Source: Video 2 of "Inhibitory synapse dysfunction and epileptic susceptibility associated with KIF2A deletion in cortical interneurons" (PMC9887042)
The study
The authors delete Kif2a in forebrain GABAergic neurons of mice using Dlx5/6-Cre-eGFP, then examine interneuron migration in the embryo, and interneuron distribution, inhibitory synapses and behaviour in older animals.

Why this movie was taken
It is an overview of the cerebral cortex in a control brain, without the deletion, for comparison with mutants. It shows a living 250 µm coronal slice from an E13.5 mouse embryo, kept in culture for about 2 h before filming. Green is eGFP in Dlx5/6-Cre-eGFP-positive cells (GABAergic interneurons); other cells are unlabelled and dark. Single panel, 10x objective; each image is five z-planes (4 µm apart) compressed into one. Images are 2 min apart; the stated length is 8 h, though the frame count suggests nearer 9 h. No clock or scale bar is visible in the frames supplied. The match to Movie S2 rests on file number and the absence of tracking marks.

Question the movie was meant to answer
How do labelled interneurons behave in the control cortex over several hours: do they move, and if so where and how?

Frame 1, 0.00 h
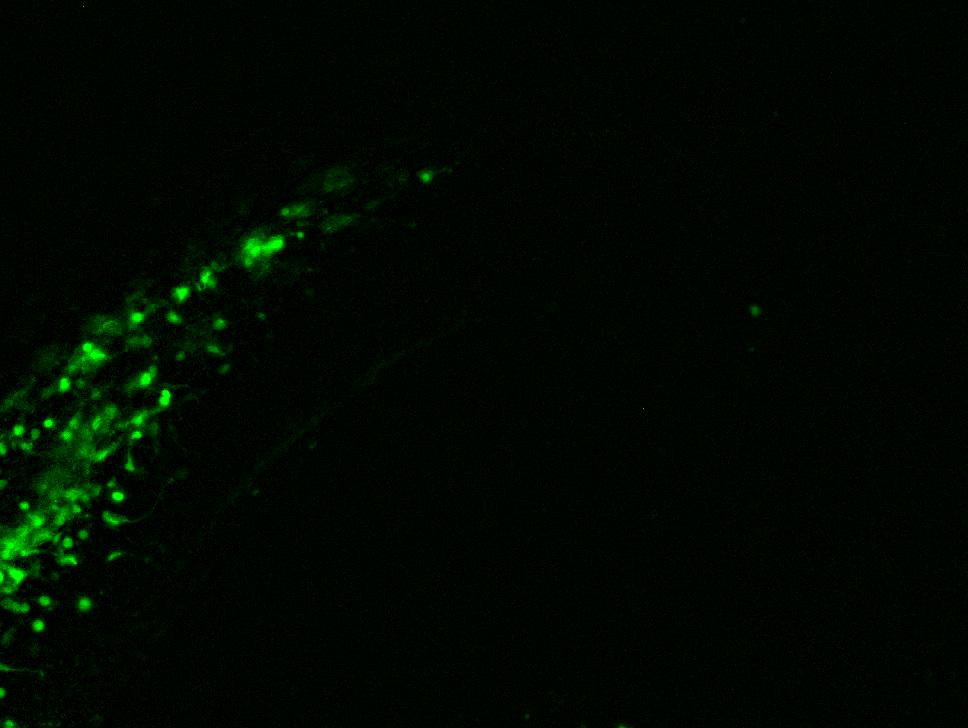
This is a slice of embryonic cortex being colonised by inhibitory neurons born elsewhere. In the mouse, GABAergic interneurons arise in the ganglionic eminences of the ventral forebrain, cross into the cortex around E12 to E13 and spread tangentially, mainly through a superficial marginal-zone/preplate stream and a deeper one near the intermediate and subventricular zones. From other work, each cell extends and branches a leading process that reads guidance cues; the centrosome and then the nucleus advance into it, so the soma moves in jumps. This depends on microtubule turnover, which KIF2A promotes by depolymerising microtubule ends. This control brain retains KIF2A and sets the normal baseline.

At the start, invasion is well under way but incomplete. The eGFP-positive interneurons crowd what is probably the lateral cortex, nearest their source, and thin into a narrow superficial file ending in a few leading cells; the cortex beyond is almost empty of them. Many somata are elongated, and some carry a process, including a long, curved one reaching out of the crowd toward the deeper cortex, as expected of migrating cells. The faint line deeper in may be the ventricular edge. One still image cannot show movement; round somata may be paused or seen end-on.

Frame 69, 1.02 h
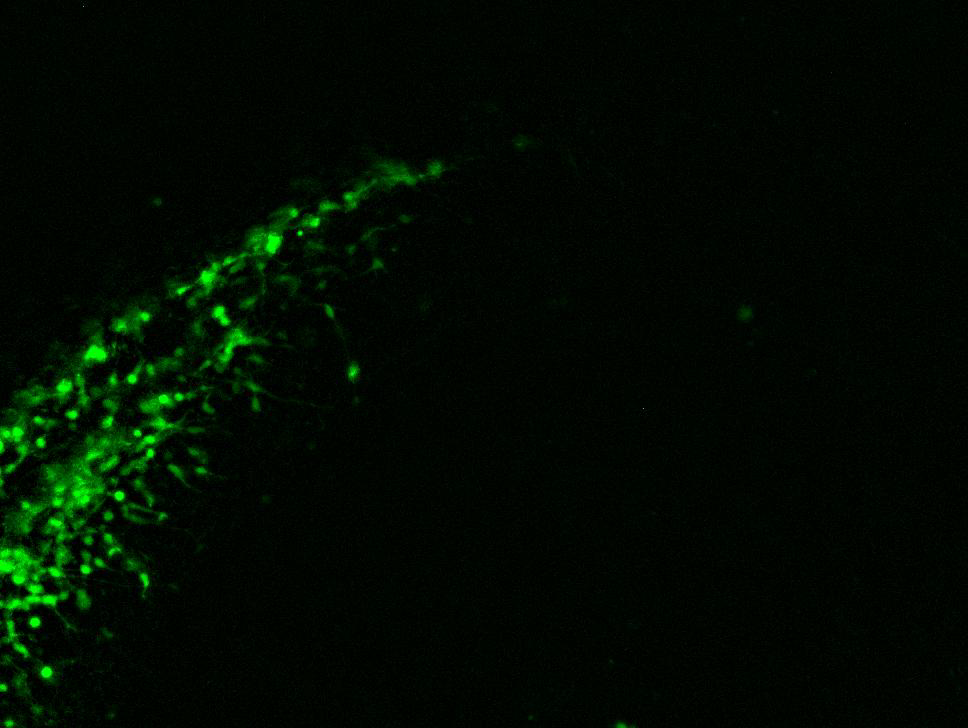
The interneurons are migrating, and the deeper population moves most: its front has spread dorsally and toward the presumed ventricular side, while many bright somata barely move, including the clusters in the superficial file. At the deep edge, one cell extends a process by about half an hour, then its soma elongates and shifts into it, stopping near the tip with little further movement. This is consistent with the expected two-step advance, in which microtubules and motors move the nucleus into the leading process, though neither is labelled here.

Several neighbours now send processes out of the crowd, some branched. Two cells, apparently linked by a thin process, have appeared beyond them, the deeper one moving toward the faint line seen earlier, which suggests ventricle-directed migration as known from other work. The superficial file has become more continuous, but its bright leading end has hardly moved; a dim cell is now visible ahead. The line has faded and the isolated cell blurred, so a focus shift may have revealed some of these cells.

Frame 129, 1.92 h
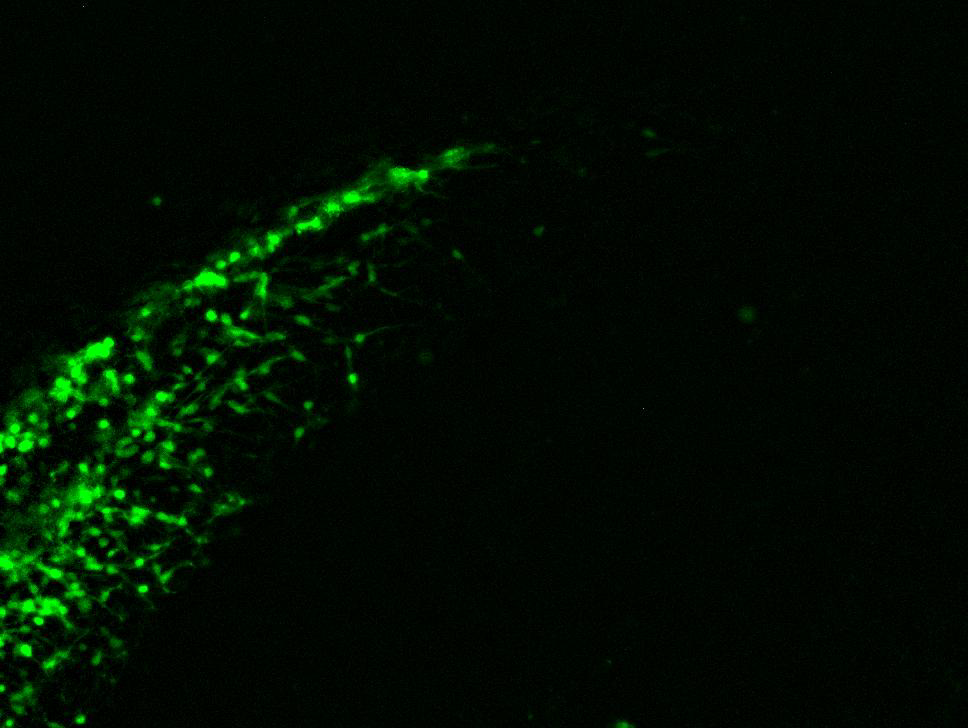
The control interneurons keep invading in bursts, both dorsally and through the depth of the wall. In the lateral cortex their deep edge closes the remaining gap and by about 1.9 h lies where the faint line was, so if that line is the ventricular edge, labelled cells now span the whole wall, though a focus shift may reveal some of them. Below the superficial file, the deeper population has opened into a fan of elongated somata with processes aligned toward the dorsal cortex, and scouts have appeared ahead. One scout keeps advancing after about 1.5 h while its neighbour stays put, so nearby cells move and pause independently. At the deep margin, a soma probably jumped along its long process within the first ten minutes, then became rounded and nearly stationary.

The linked pair differs too. The upper cell slides partway along the connecting process, then extends a new one dorsally. This looks like steering by branch choice, which probably involves remodelling its microtubules. The deeper cell has stayed round and nearly still, so its earlier ventricle-directed movement did not continue.

The superficial file finally lengthens: thin processes extend from its tip around 1.8 h and bright somata occupy that space by 1.9 h. Faint cells farther dorsally may have come into focus rather than travelled there.

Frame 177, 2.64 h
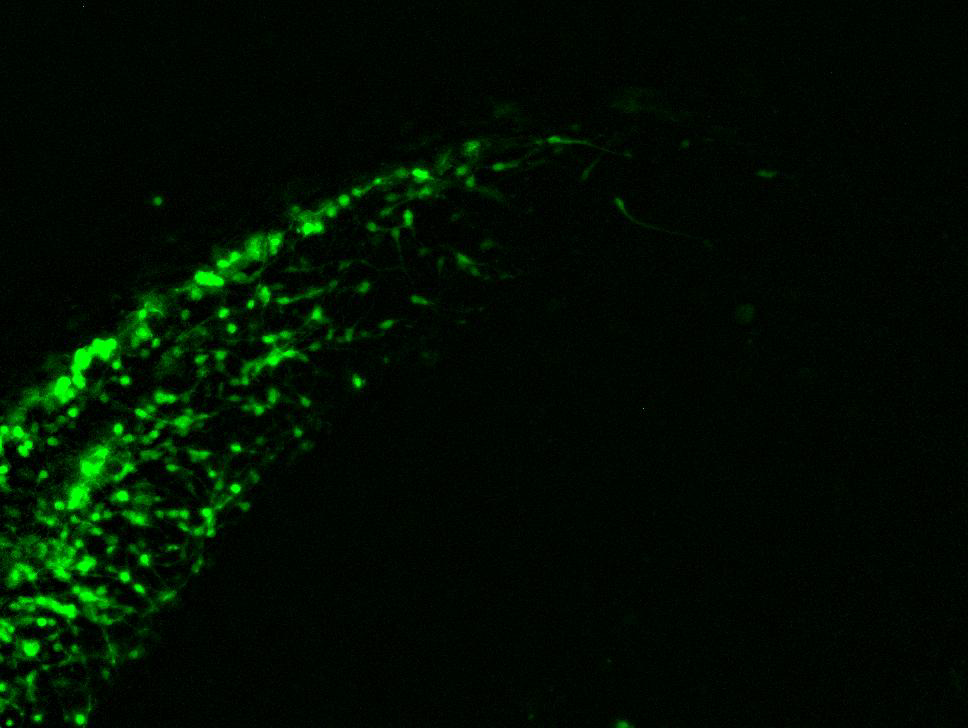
The control interneurons now advance mainly as individual pioneers ahead of the superficial stream. One faint scout, which I suspected had only come into focus, extends a process around 2.3 h and then moves rapidly dorsally after more than ten minutes of little displacement, so it is migrating.

Below the stream's tip, two pioneers choose opposite levels. The scout that had been advancing stays put until about 2.15 h, then sends a process back toward the surface; its soma elongates into that process and nears the superficial stream by 2.64 h. Beside it, a cell coming into focus extends a long dorsal process, and its soma follows from about 2.5 h. Between about 2.2 and 2.5 h the two processes meet at an angle and could pass for branches of one cell, but two somata are present throughout and then separate. The second cell's curved path leads away from the surface, hinting at a departure from the superficial route. Cells in the same place therefore need not make the same choice, probably because each leading process samples its own cues.

The stream itself follows: processes extend first, then an elongated soma occupies the space near its former tip. The deeper fan also spreads dorsally, while superficial clusters and the round cell of the former linked pair stay almost still.

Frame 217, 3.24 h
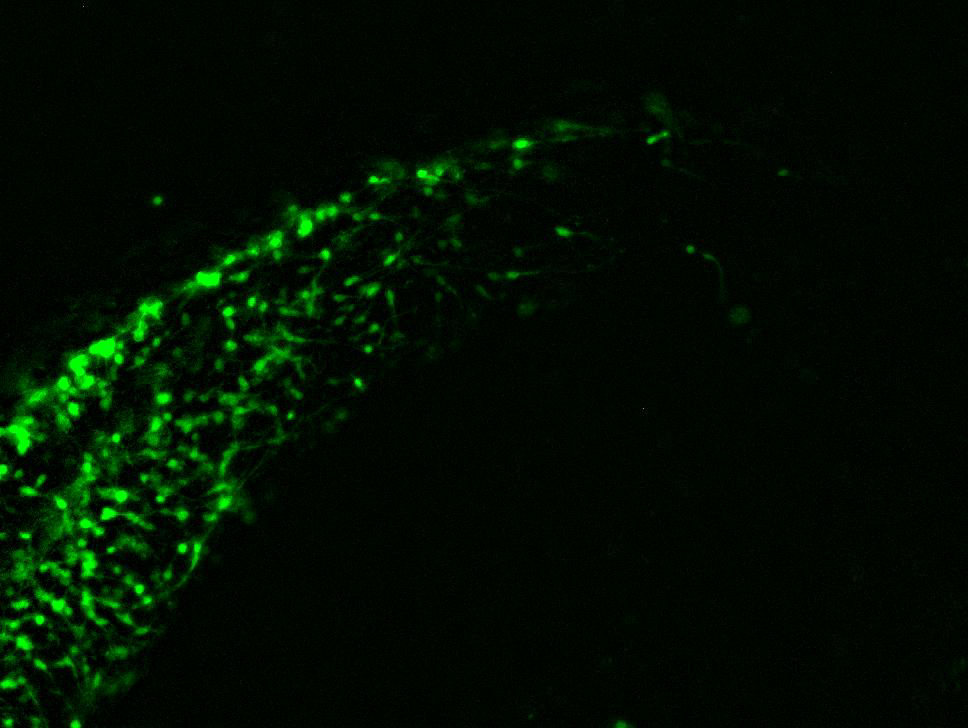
The control interneurons keep colonising the cortex in alternating runs and pauses, and the pioneers now diverge. The former tip cell of the superficial stream leaves its neighbours. Its process is forked by about 2.8 h, and after slowing near the fork the soma moves into the more superficial branch near 3.1 h. Below it, the pioneer on the curved path runs until about 2.85 h, pauses, steps forward again just before 3.1 h and rounds up, and its leading process bends sharply toward the deeper cortex. This supports the suspected departure from the superficial route. A swelling ahead of its soma may be the centrosome-containing dilation known to precede nuclear movement, or a second cell.

At the deeper front, another soma jumps along its process until about 3.0 h, then holds still with a process ahead. The most dorsal scout has nearly stopped but points a thin process dorsally, so pausing probably does not halt exploration.

Elongated cells and processes now align along the deep margin, suggesting a tangential path there, though a focus shift may contribute. Superficial clusters remain almost fixed.

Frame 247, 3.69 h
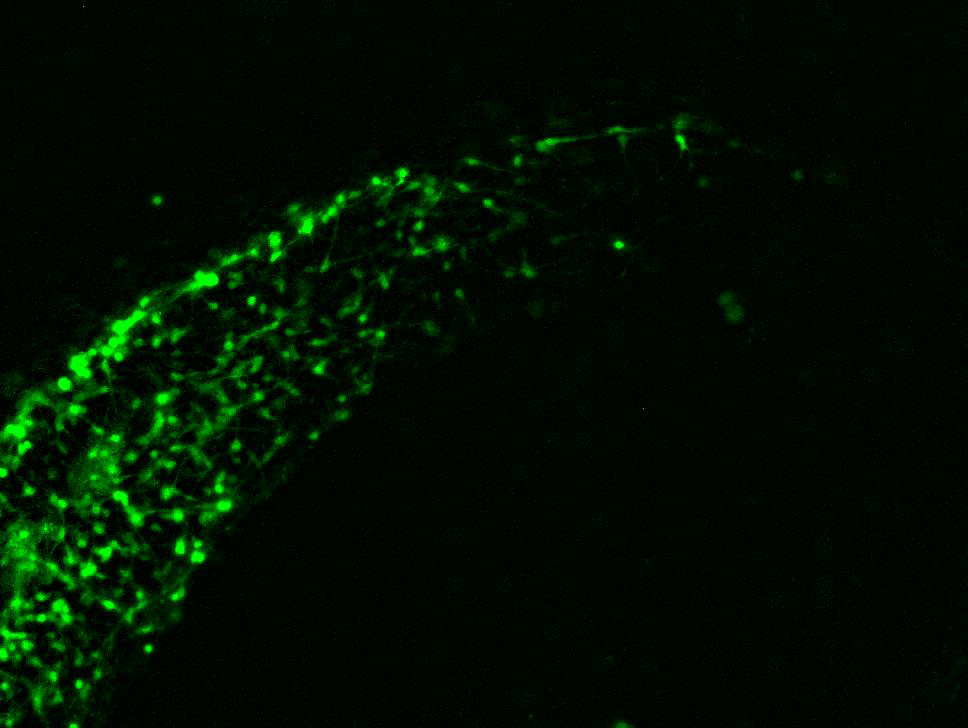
The pioneers at the front complete somal moves along paths their leading processes had already laid out. The cell on the curved route turns into its bent process, makes its clearest jump near 3.5 h, then stops beside the dim round cell at the end of that process. This confirms its inward turn. Two bright spots along the process give way to one, which fits a soma catching up with a swelling but does not prove it; its fading suggests it also moved out of focus.

A second pioneer below the superficial stream barely moves at first, runs dorsally from about 3.3 to 3.6 h, then halts and rounds up near where its process had ended, as expected if nuclear movement completes one cycle.

The stream's former tip cell slows, and by 3.5 h points a process deeper, forked by 3.7 h. It is probably sampling an exit from the superficial route, while elongated followers close the gap behind it. Somata also become more visible along the deep margin, supporting tangential travel there, though focus may contribute.

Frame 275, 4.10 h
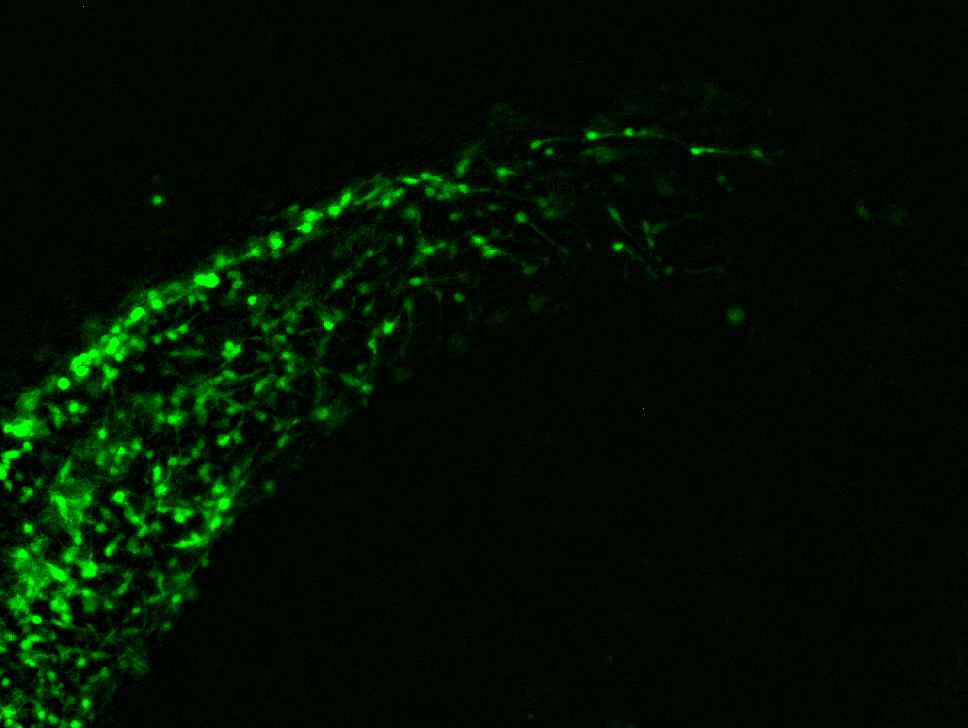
The control interneurons now clearly leave the superficial stream for the deeper cortex, but not at the cell I expected. Two cells just behind the tip dive inward: thin processes hang below the stream by about 3.8 h, elongated somata follow by 3.9 h, and by 4.1 h both lie near the paused pioneer, which has not moved. The former tip cell instead shifts only slightly deeper, loses its forked inward process, and by about 3.97 h has a long dorsal one. My reading that it was sampling an exit therefore fits only as a trial that it abandoned, probably with microtubules dismantled in one branch and stabilised in another. The bright spot at its far end is most likely a second cell: an elongated body already lay ahead by 3.3 h and stepped dorsally near 3.75 h, before the process reached it.

The most dorsal scout waits until about 3.9 h, then runs on. The pioneer beside the dim round cell is no longer distinguishable, probably out of focus. Along the deep margin, processes and somata align more clearly, though one bright soma there stays fixed, which strengthens the case for a second tangential route.

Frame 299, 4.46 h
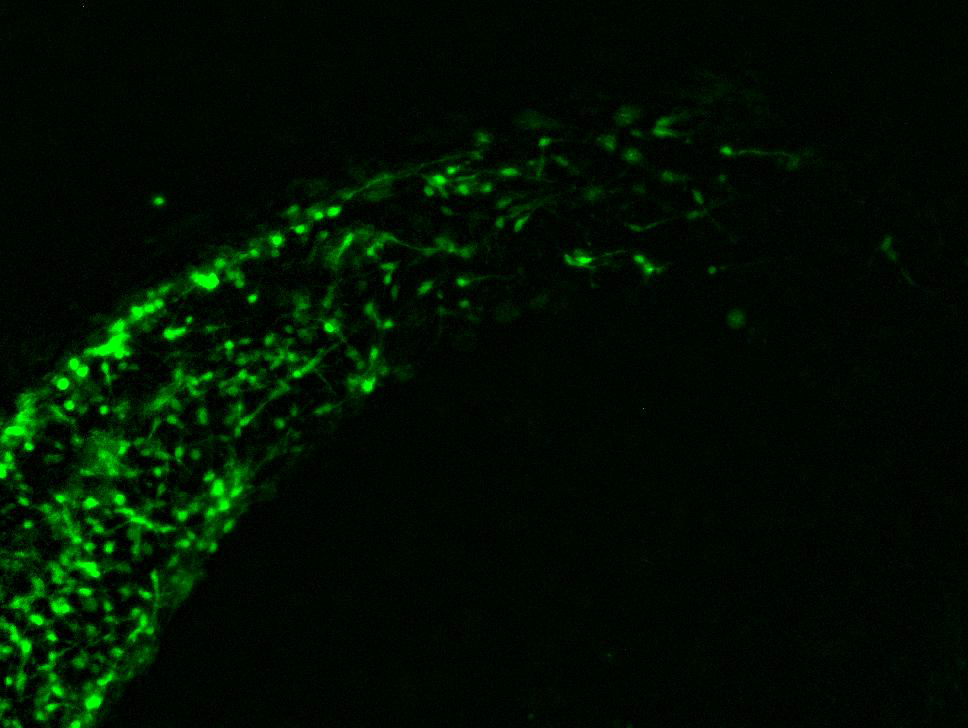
The interneurons below the superficial stream now sort themselves onto different levels, and leading processes again predict where somata go. Of the two divers, one continues deeper until it meets the paused pioneer, which also moves down its short, deeper process. The other stops, then from about 4.3 h grows a dorsal process and begins to follow it, so its inward step was a change of level before tangential travel. A third cell, which had sat behind the pioneer, pulls clear of the divers by about 4.15 h, pauses, and moves on dorsally along its process after about 4.35 h. Further on, a small soma runs along its dorsal process until about 4.28 h, then almost stops while keeping a process ahead.

Behind them, a bright soma that is distinct by 4.28 h slides forward and meets the end of an inward path; which cell it was earlier is uncertain.

Two cells lead at the dorsal front. They are distinct by about 4.2 h, and both then point processes toward the deeper cortex and shift inward, though sharper focus helps reveal them. The former tip cell advances slowly, its process ending in a small branched tip beside the second cell, which keeps just ahead. The isolated round cell and most superficial clusters stay put.

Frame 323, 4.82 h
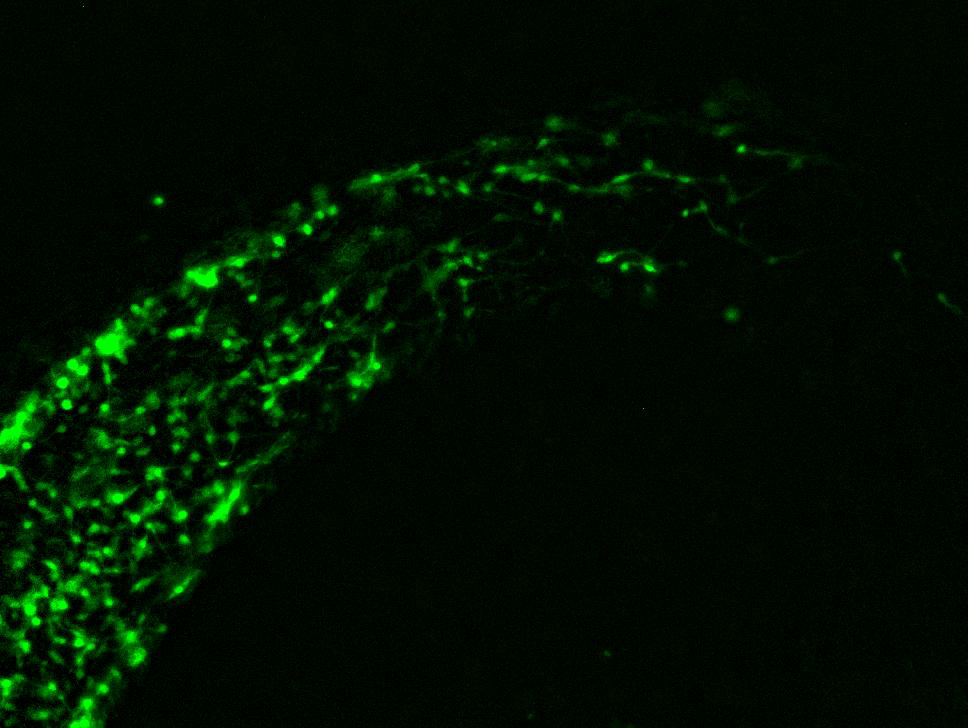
The two most advanced interneurons continue their inward turn, one after the other. One slides quickly down the process laid out toward the deeper cortex, then slows after about 4.7 h, while its brighter companion stays behind until nearly then before edging along the same path. They share a route but not a rhythm, so each probably times its own nuclear steps.

Below the superficial stream, the small paused soma resumes its dorsal run, while near one diver an elongated soma enters a process that bends inward, so the choice of level remains open. In the stream, elongated somata fill stretches previously spanned by thin processes. The former tip cell closes on the bright body ahead while a thin process extends beyond; whether that process belongs to the tip cell or to the second cell is unclear.

Along the deep margin, somata elongate with processes pointing dorsally, strengthening the case for tangential travel there. The isolated round cell and superficial clusters barely move.

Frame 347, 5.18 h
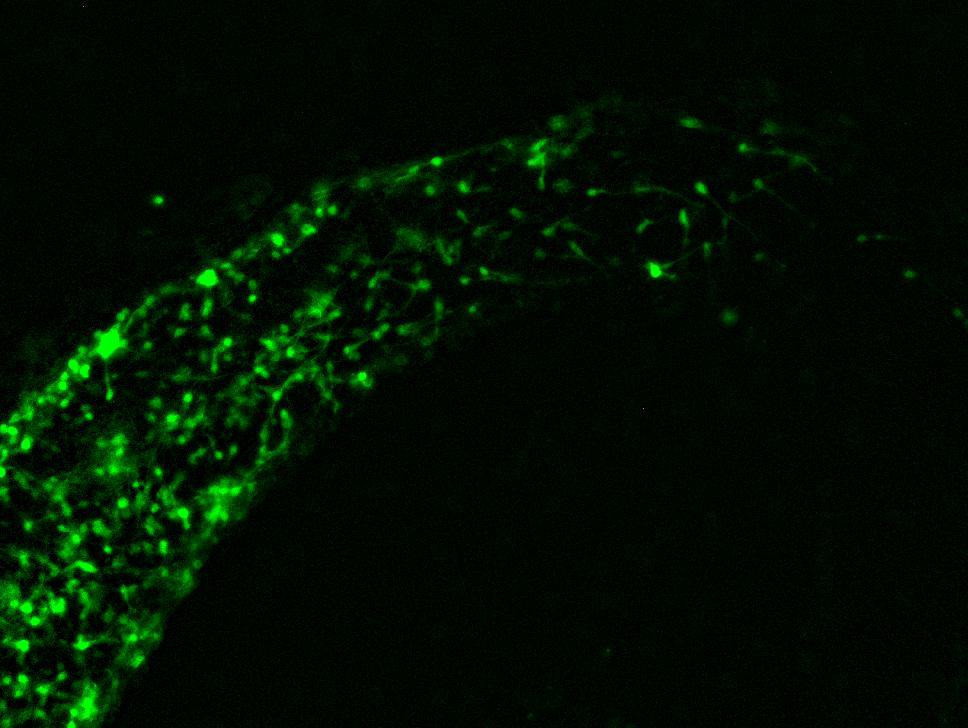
The interneurons are emptying out of the lower superficial stream into the space beneath it. Cells that lay in line are replaced from about 5.0 h by elongated somata with processes bent toward the deeper cortex, converging around the earlier divers, which now appear as one bright, branched body; they may overlap rather than touch. A slight focus shift may exaggerate this thinning, but the curved processes favour a real inward exit. Others keep to the surface: one soma slides dorsally along the outer edge while the former tip cell stalls.

The small soma below the stream confirms its suspected dorsal run: it moves fast until about 5.06 h, then nearly stops with a process ahead, joining the two scouts, which creep inward.

An elongated soma rises from below toward one otherwise fixed superficial cluster, with its process pointing up into it. It is probably a cell joining the cluster, so these clusters may not be wholly static. Along the deep margin, branched processes now link into the fan, suggesting that the deep route is not a closed lane.

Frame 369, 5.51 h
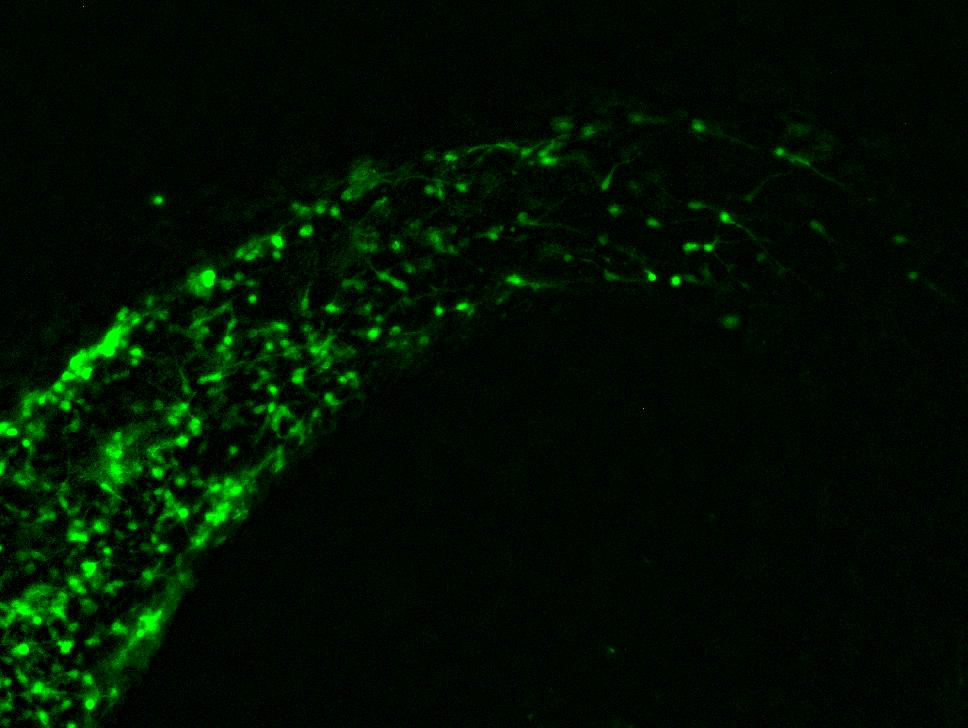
The control interneurons keep stepping inward and dorsally in individual jumps along paths their processes marked out. One cell beneath the former tip cell stays near the superficial route until about 5.3 h, then its soma runs down the process it already pointed deeper. The former tip cell ends its stall, slides dorsally from about 5.25 to 5.4 h until it meets the bright body ahead, then stops. The two can then hardly be separated; since that body was probably a second cell, overlap may explain this better than a swelling. The rear scout jumps early and then creeps, while the next stays put with a process ahead.

The bright branched body separates by 5.35 h into two round somata, confirming overlapping cells.

The soma beneath the superficial cluster draws closer and by about 5.5 h is no longer separable from it, as expected of a cell joining along its leading process.

Along the deep route, one soma shifts dorsally along its long process.

